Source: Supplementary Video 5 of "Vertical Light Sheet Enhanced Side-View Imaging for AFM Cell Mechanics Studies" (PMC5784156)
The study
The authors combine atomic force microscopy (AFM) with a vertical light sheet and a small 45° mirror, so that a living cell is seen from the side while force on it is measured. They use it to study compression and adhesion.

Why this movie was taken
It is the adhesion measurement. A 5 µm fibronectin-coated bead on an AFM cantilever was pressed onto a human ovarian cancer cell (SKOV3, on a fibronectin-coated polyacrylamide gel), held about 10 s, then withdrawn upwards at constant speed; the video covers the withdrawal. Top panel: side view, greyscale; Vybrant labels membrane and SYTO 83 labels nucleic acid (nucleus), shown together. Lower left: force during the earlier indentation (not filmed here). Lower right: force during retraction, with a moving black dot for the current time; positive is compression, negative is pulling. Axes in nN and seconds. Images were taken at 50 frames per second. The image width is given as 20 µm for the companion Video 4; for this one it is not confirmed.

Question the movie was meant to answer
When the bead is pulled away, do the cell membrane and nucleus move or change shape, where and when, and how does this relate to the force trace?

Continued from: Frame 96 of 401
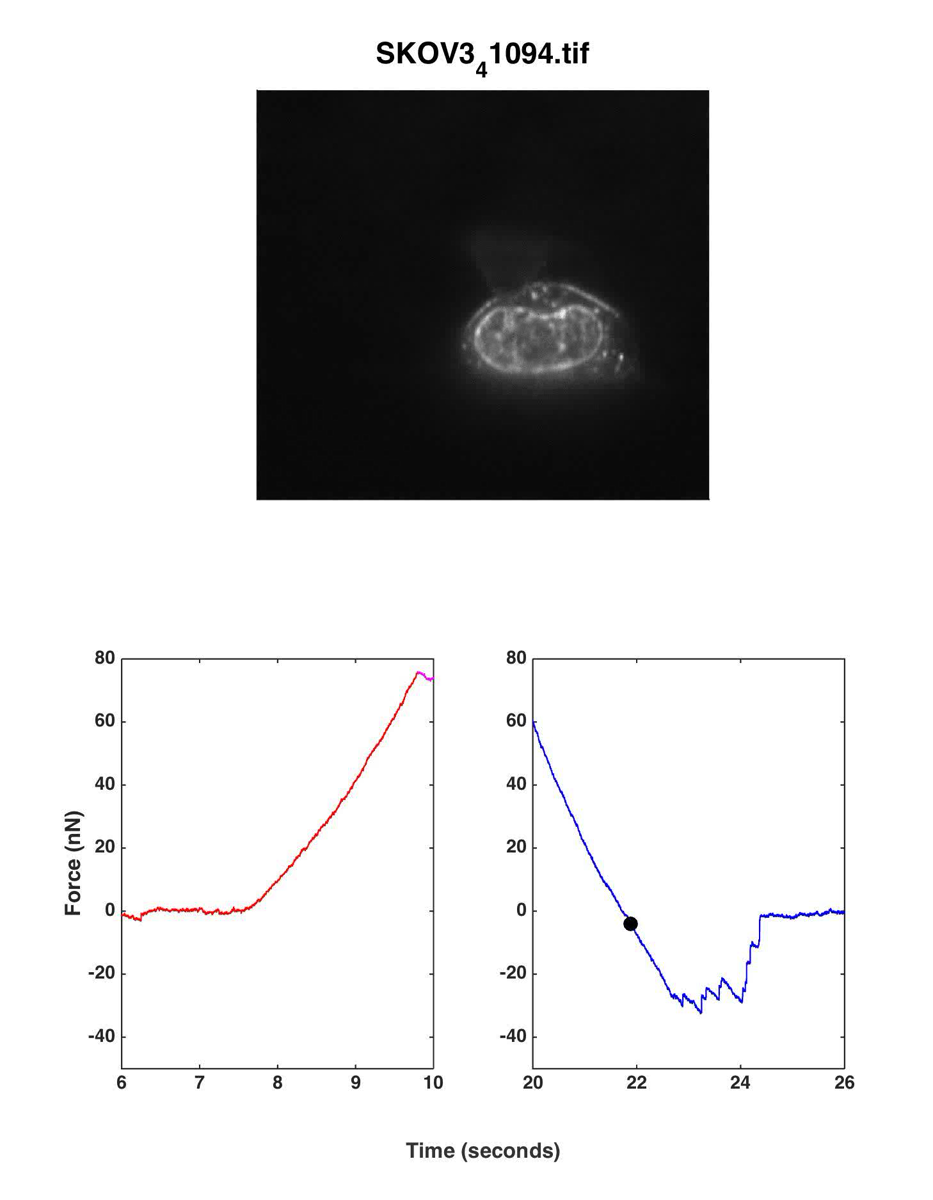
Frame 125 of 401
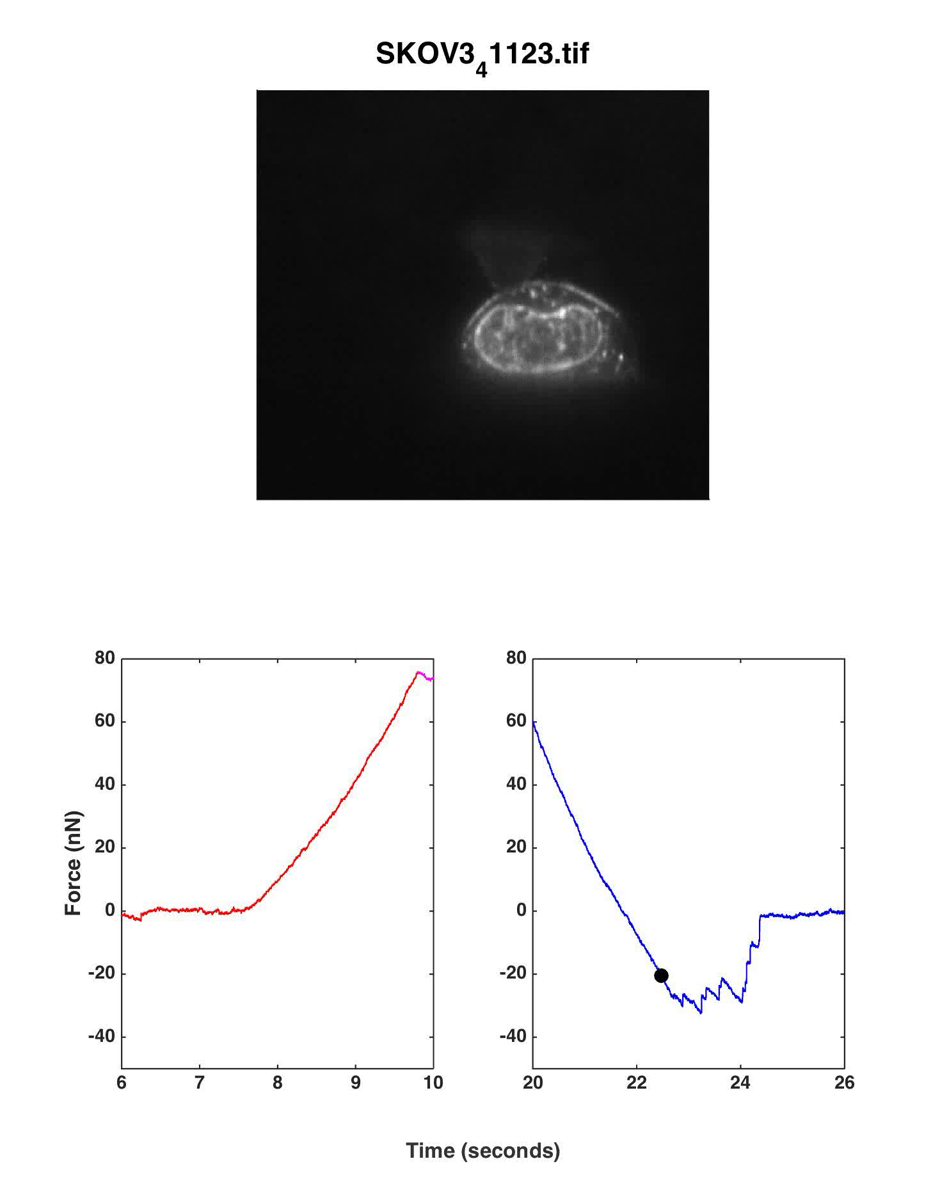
The cell is now under substantial tension and still holds the bead: over about 0.6 s the pull grows from −4 to about −20 nN, nearly two-thirds of its later maximum. The membrane beneath the bead rises by roughly 0.6 µm, making the upper outline an almost continuous arch with vesicle-like cytoplasm below it. This fits the cell surface being drawn up by adhesive links, probably integrin-fibronectin bonds backed by the cortex.

The nucleus moves too. Its shoulder under the bead rises by about 0.2 µm, and its lower face on that side by somewhat under 0.1 µm, while the central notch persists. Membrane therefore moves more than nucleus, and nucleus more than its base. Because compression ended before this interval, the rise is either nuclear lift by the adhesive pull through cytoplasm and cytoskeleton, or delayed recovery from the squeeze; the two cannot yet be separated.

Force changes steadily at about 28 nN per second, close to the rate around zero. The attachment is therefore stretching without a resolved rupture or marked softening, though individual bonds could break unseen.

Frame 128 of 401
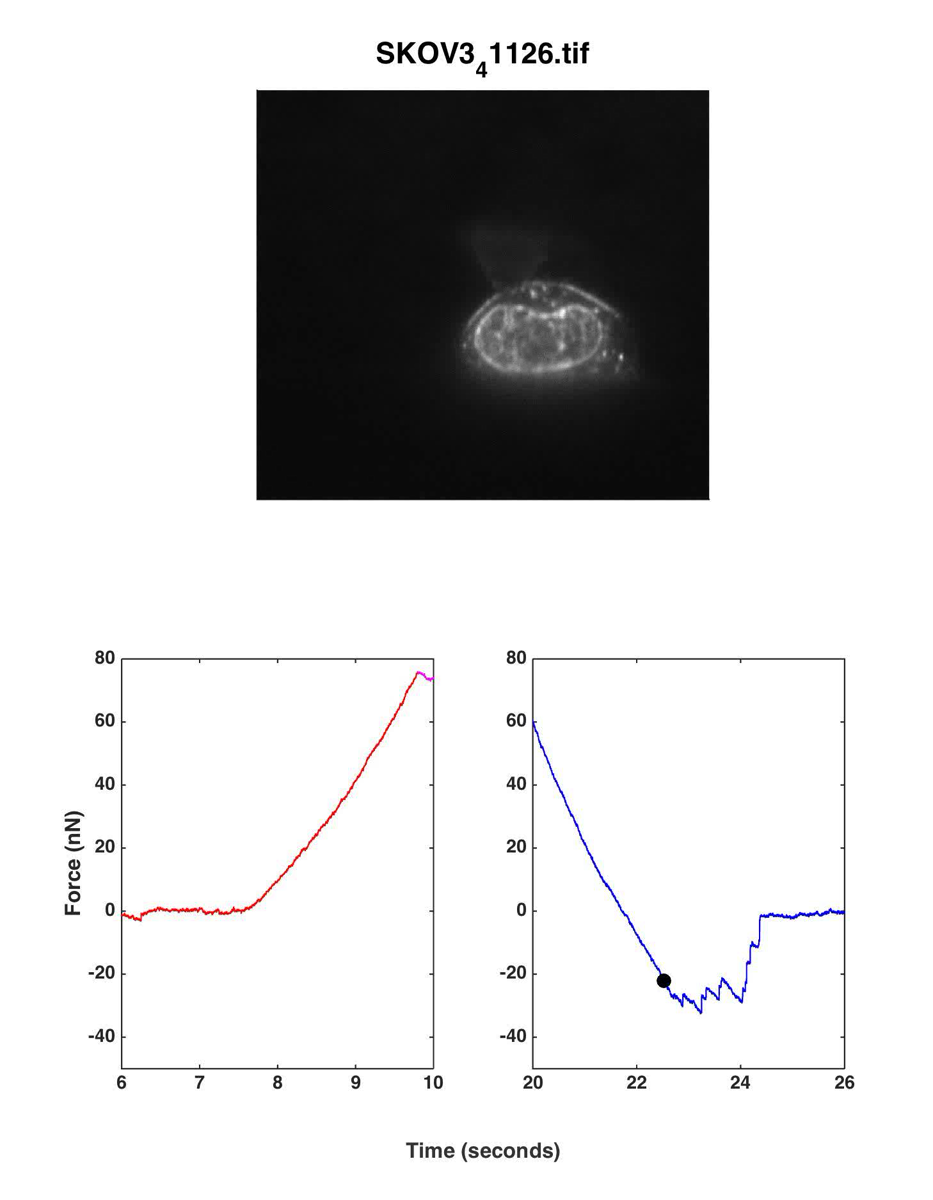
The cell still holds the bead, and its attachment takes up slightly more tension: over 60 ms the pull grows from about −20 to −22 nN, with no resolvable change in membrane or nucleus. The upper membrane keeps its nearly continuous arch over the vesicle-like cytoplasm. The nucleus stays dished on top, with its ends and lower face in place. The small rise of the cell surface noted last time therefore persists, but any further stretch in so short a time is too small to see.

In other work, single integrin-fibronectin bonds typically break at tens to around a hundred piconewtons. If such bonds carry this load, hundreds or more are probably sharing it, so a few could fail and pass their load to neighbours without a visible step. The force still changes smoothly, but the trace shows its first sawtooth drops only a few tenths of a second ahead, so the contact may be nearing its limit.

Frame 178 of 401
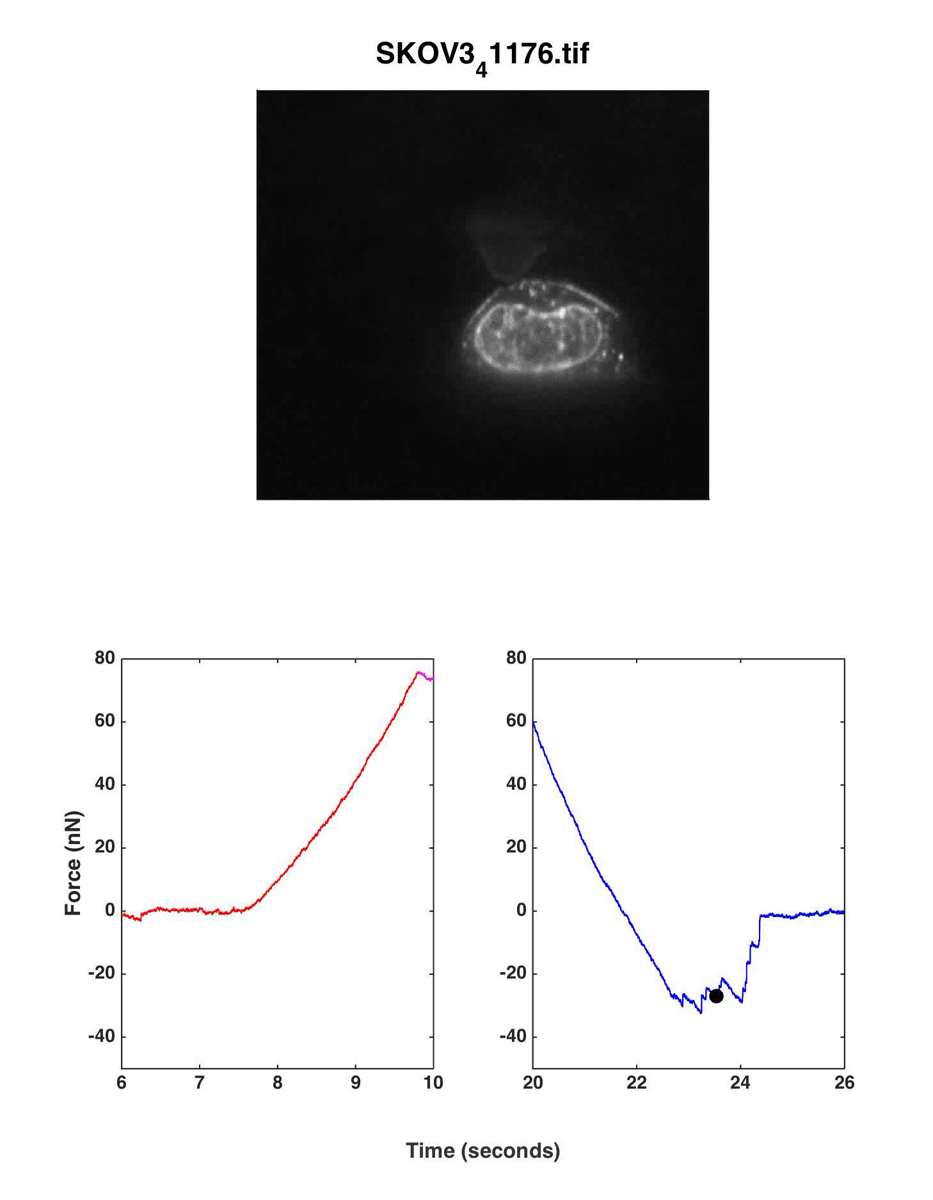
The cell's attachment to the bead has started to fail in steps, but it still holds. Tension grows from about −22 to −30 nN, slips by 3–4 nN near 22.9 s, and rebuilds to its maximum of about −32 nN near 23.25 s. It then drops by about 5 nN within one 20 ms step and, a tenth of a second later, by a further 3–4 nN to about −25 nN, before reloading to −27 nN. If bonds of tens to a hundred piconewtons carry the load, each drop implies dozens or more letting go together, perhaps as integrin clusters peel from the contact edge, although local membrane-cortex separation could also contribute.

Between drops, tension now rises at only about 14–16 nN per second, roughly half the earlier rate. That softening begins slightly before the first clear drop, so fewer links or a yielding cortex probably carry the load.

The membrane under the bead is drawn up by roughly another half micrometre, and a narrow gap opens between bead and cell on the outer flank, so the contact seems to peel from that side toward the middle. The nuclear shoulder rises about 0.15 µm more by the peak, then sinks back by a few tens of nanometres after the large drops. Tension at the bead therefore probably reaches the nucleus.

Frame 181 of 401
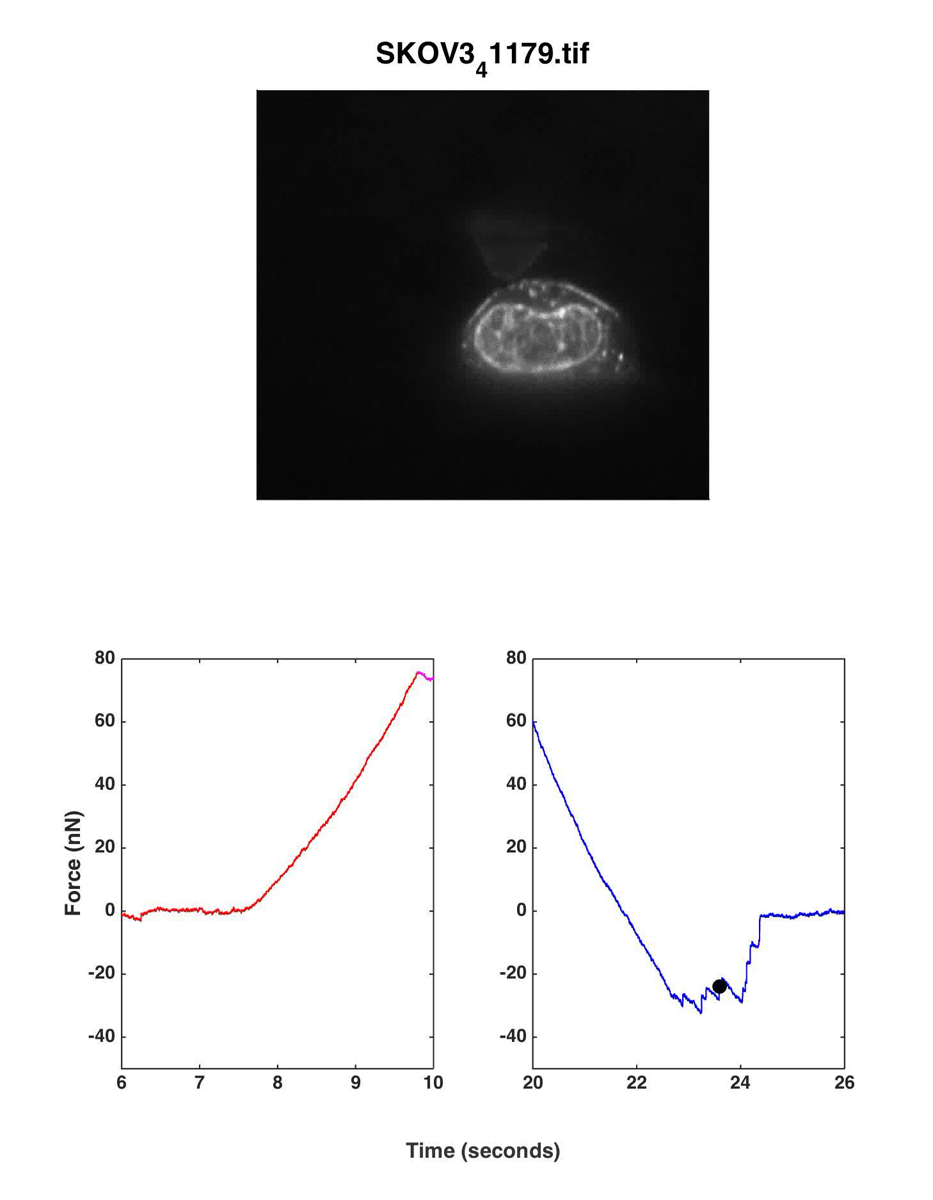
The cell loses another part of its attachment but stays bound. Tension first builds from about −27 to −28 nN over two steps, then falls to about −24 nN within a single 20 ms step. The dot sits partway up this jump, which the trace continues to about −21 nN. Slow loading followed by abrupt release fits a group of links failing together, probably integrin-fibronectin bonds at the contact edge, with the survivors taking up the load. A patch of membrane peeling from its cortex could look the same.

The cell recoils in the same step. The membrane on the outer flank beneath the bead drops by roughly 0.2 µm, and the nuclear shoulder sinks by about 50 nm, too little to notice by eye but several times the measurement scatter. The central notch and lower nuclear face look unchanged. About a seventh of the tension has been released, and its effect is transmitted through the cytoplasm to the nucleus within 20 ms, which points to an elastic connection between bead and nucleus.

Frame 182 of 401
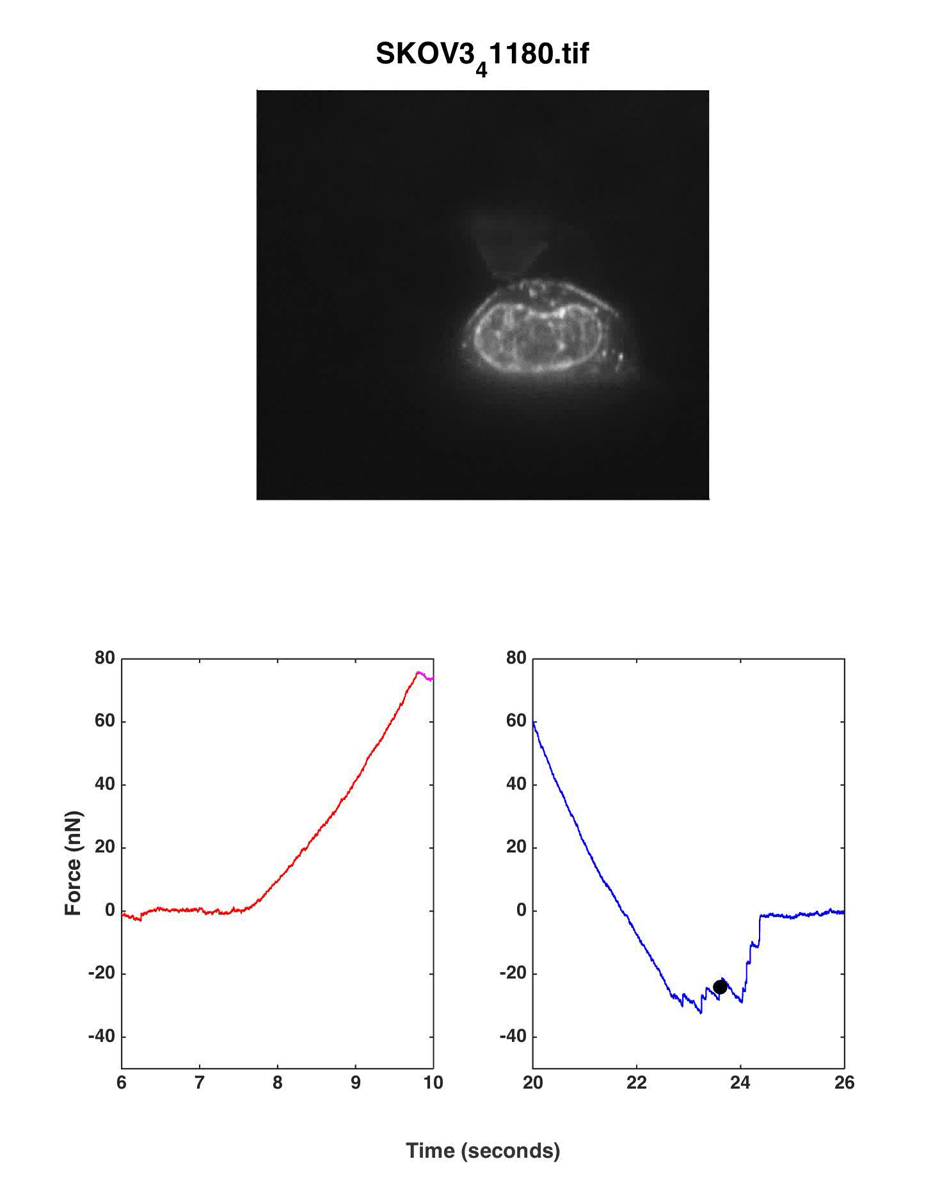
The cell still holds the bead, and its attachment has paused partway through this release. Over this 20 ms step the pull stays near −24 nN, although the trace reaches about −21 nN just ahead. The release is therefore probably not one clean break. One group of links seems to have let go and the survivors briefly carried the load before a further group fails, though the dot hides the fine detail of the trace here.

The recoil of the last step does not grow. The membrane on the outer flank stays below its pre-rupture height, and the nuclear shoulder keeps only part of its small sinking, perhaps lifted again slightly by the surviving links; one frame cannot settle this. The notch and lower nuclear face hold their positions. The brightening includes the empty background, so it does not report a change in either label. A response that is immediate and then stops is more like elastic recoil than slow viscous flow, although 20 ms is too short to exclude a slower part.

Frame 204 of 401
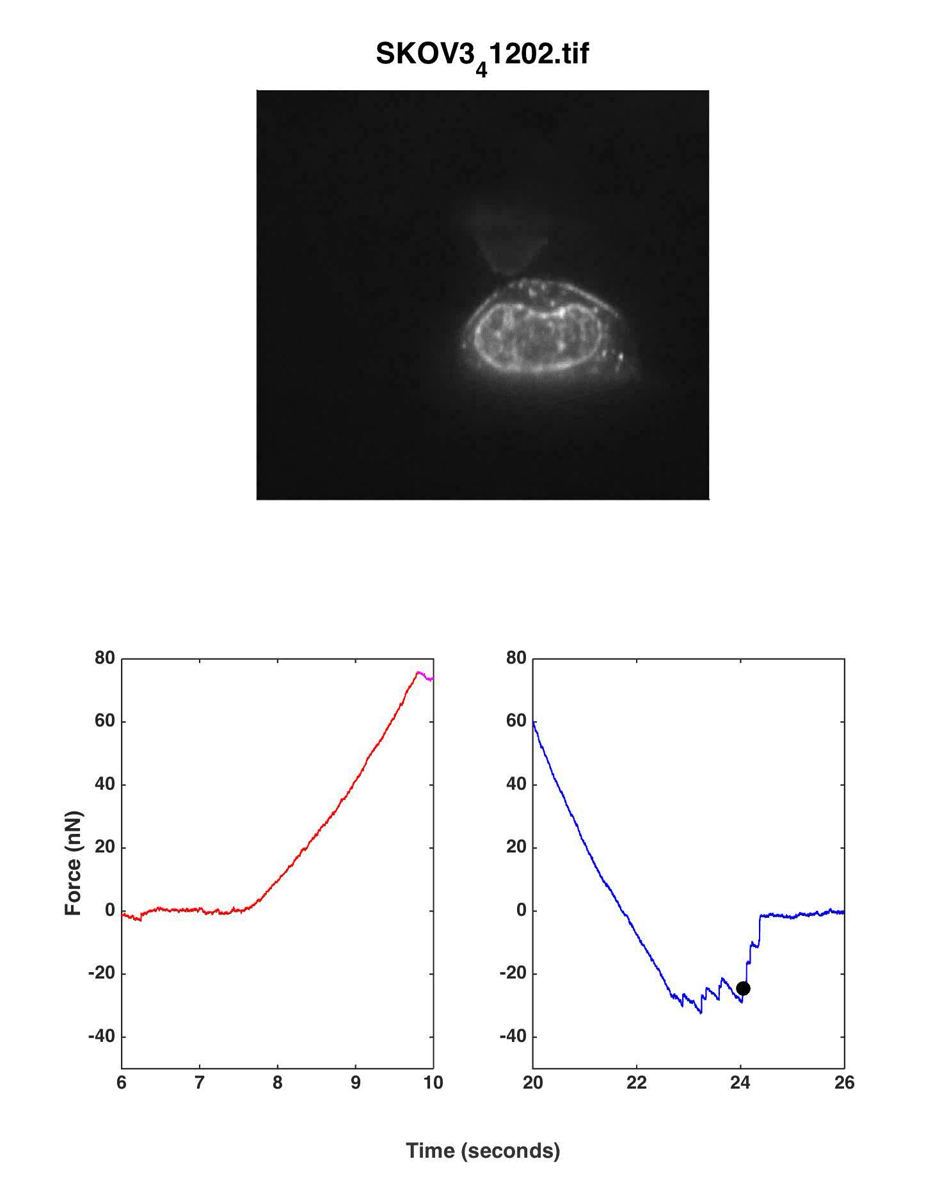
The cell reloads its attachment to the bead and then begins another failure. After the previous release bottoms out near −21 nN, tension climbs again over about 0.35 s to roughly −29 nN, and it has now slipped back to about −24 or −25 nN. The dot sits partway up a steep drop that the trace continues toward −16 nN, so this probably starts the final detachment cascade.

The reloading, at roughly 20 nN per second, is steeper than between the earlier drops. The surviving links and cortex are therefore still fairly stiff, and the earlier softening may partly reflect small, unresolved ruptures or yielding rather than a lasting loss of stiffness. Integrin-fibronectin bonds are the likely links, though membrane separating from cortex remains possible.

As tension rebuilds, the nuclear shoulder is lifted again by about 60 nm; at the new slip it and the outer-flank membrane begin to sink. The nucleus thus follows the load up and down. In the imaged plane the bead's underside now stands off the membrane, yet most of the tension remains, so the surviving links must be too thin or dim to see here or lie outside this plane.

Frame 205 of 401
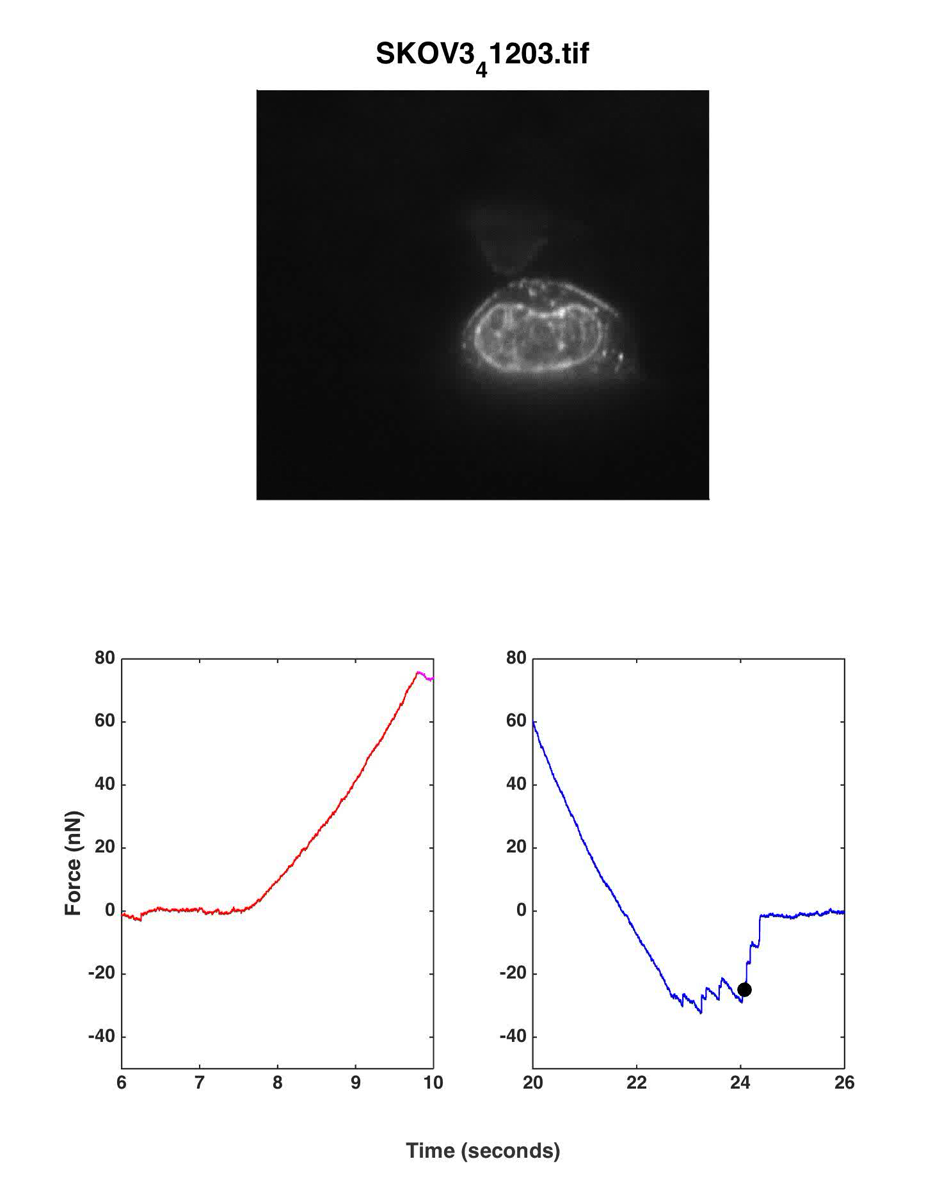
The cell still holds the bead, and its attachment pauses after the first slip of this release. Over this 20 ms step the pull stays near −25 nN, perhaps rising slightly, although the trace drops to about −16 nN just ahead. The fall I described as one steep drop is therefore better read as at least two stages. The surviving links, probably integrin-fibronectin bonds, seem to have caught the load shed from −29 nN and are briefly carrying it, much as in the previous release. More load on each survivor would shorten bond lifetimes, which could explain why further failures follow so closely.

Neither membrane nor nucleus visibly responds. The membrane keeps its arch over the vesicle-like cytoplasm, and the nucleus stays dished with its lower face in place. Most of the tension remains, so little recoil is expected yet; the larger drops ahead will be a better test.

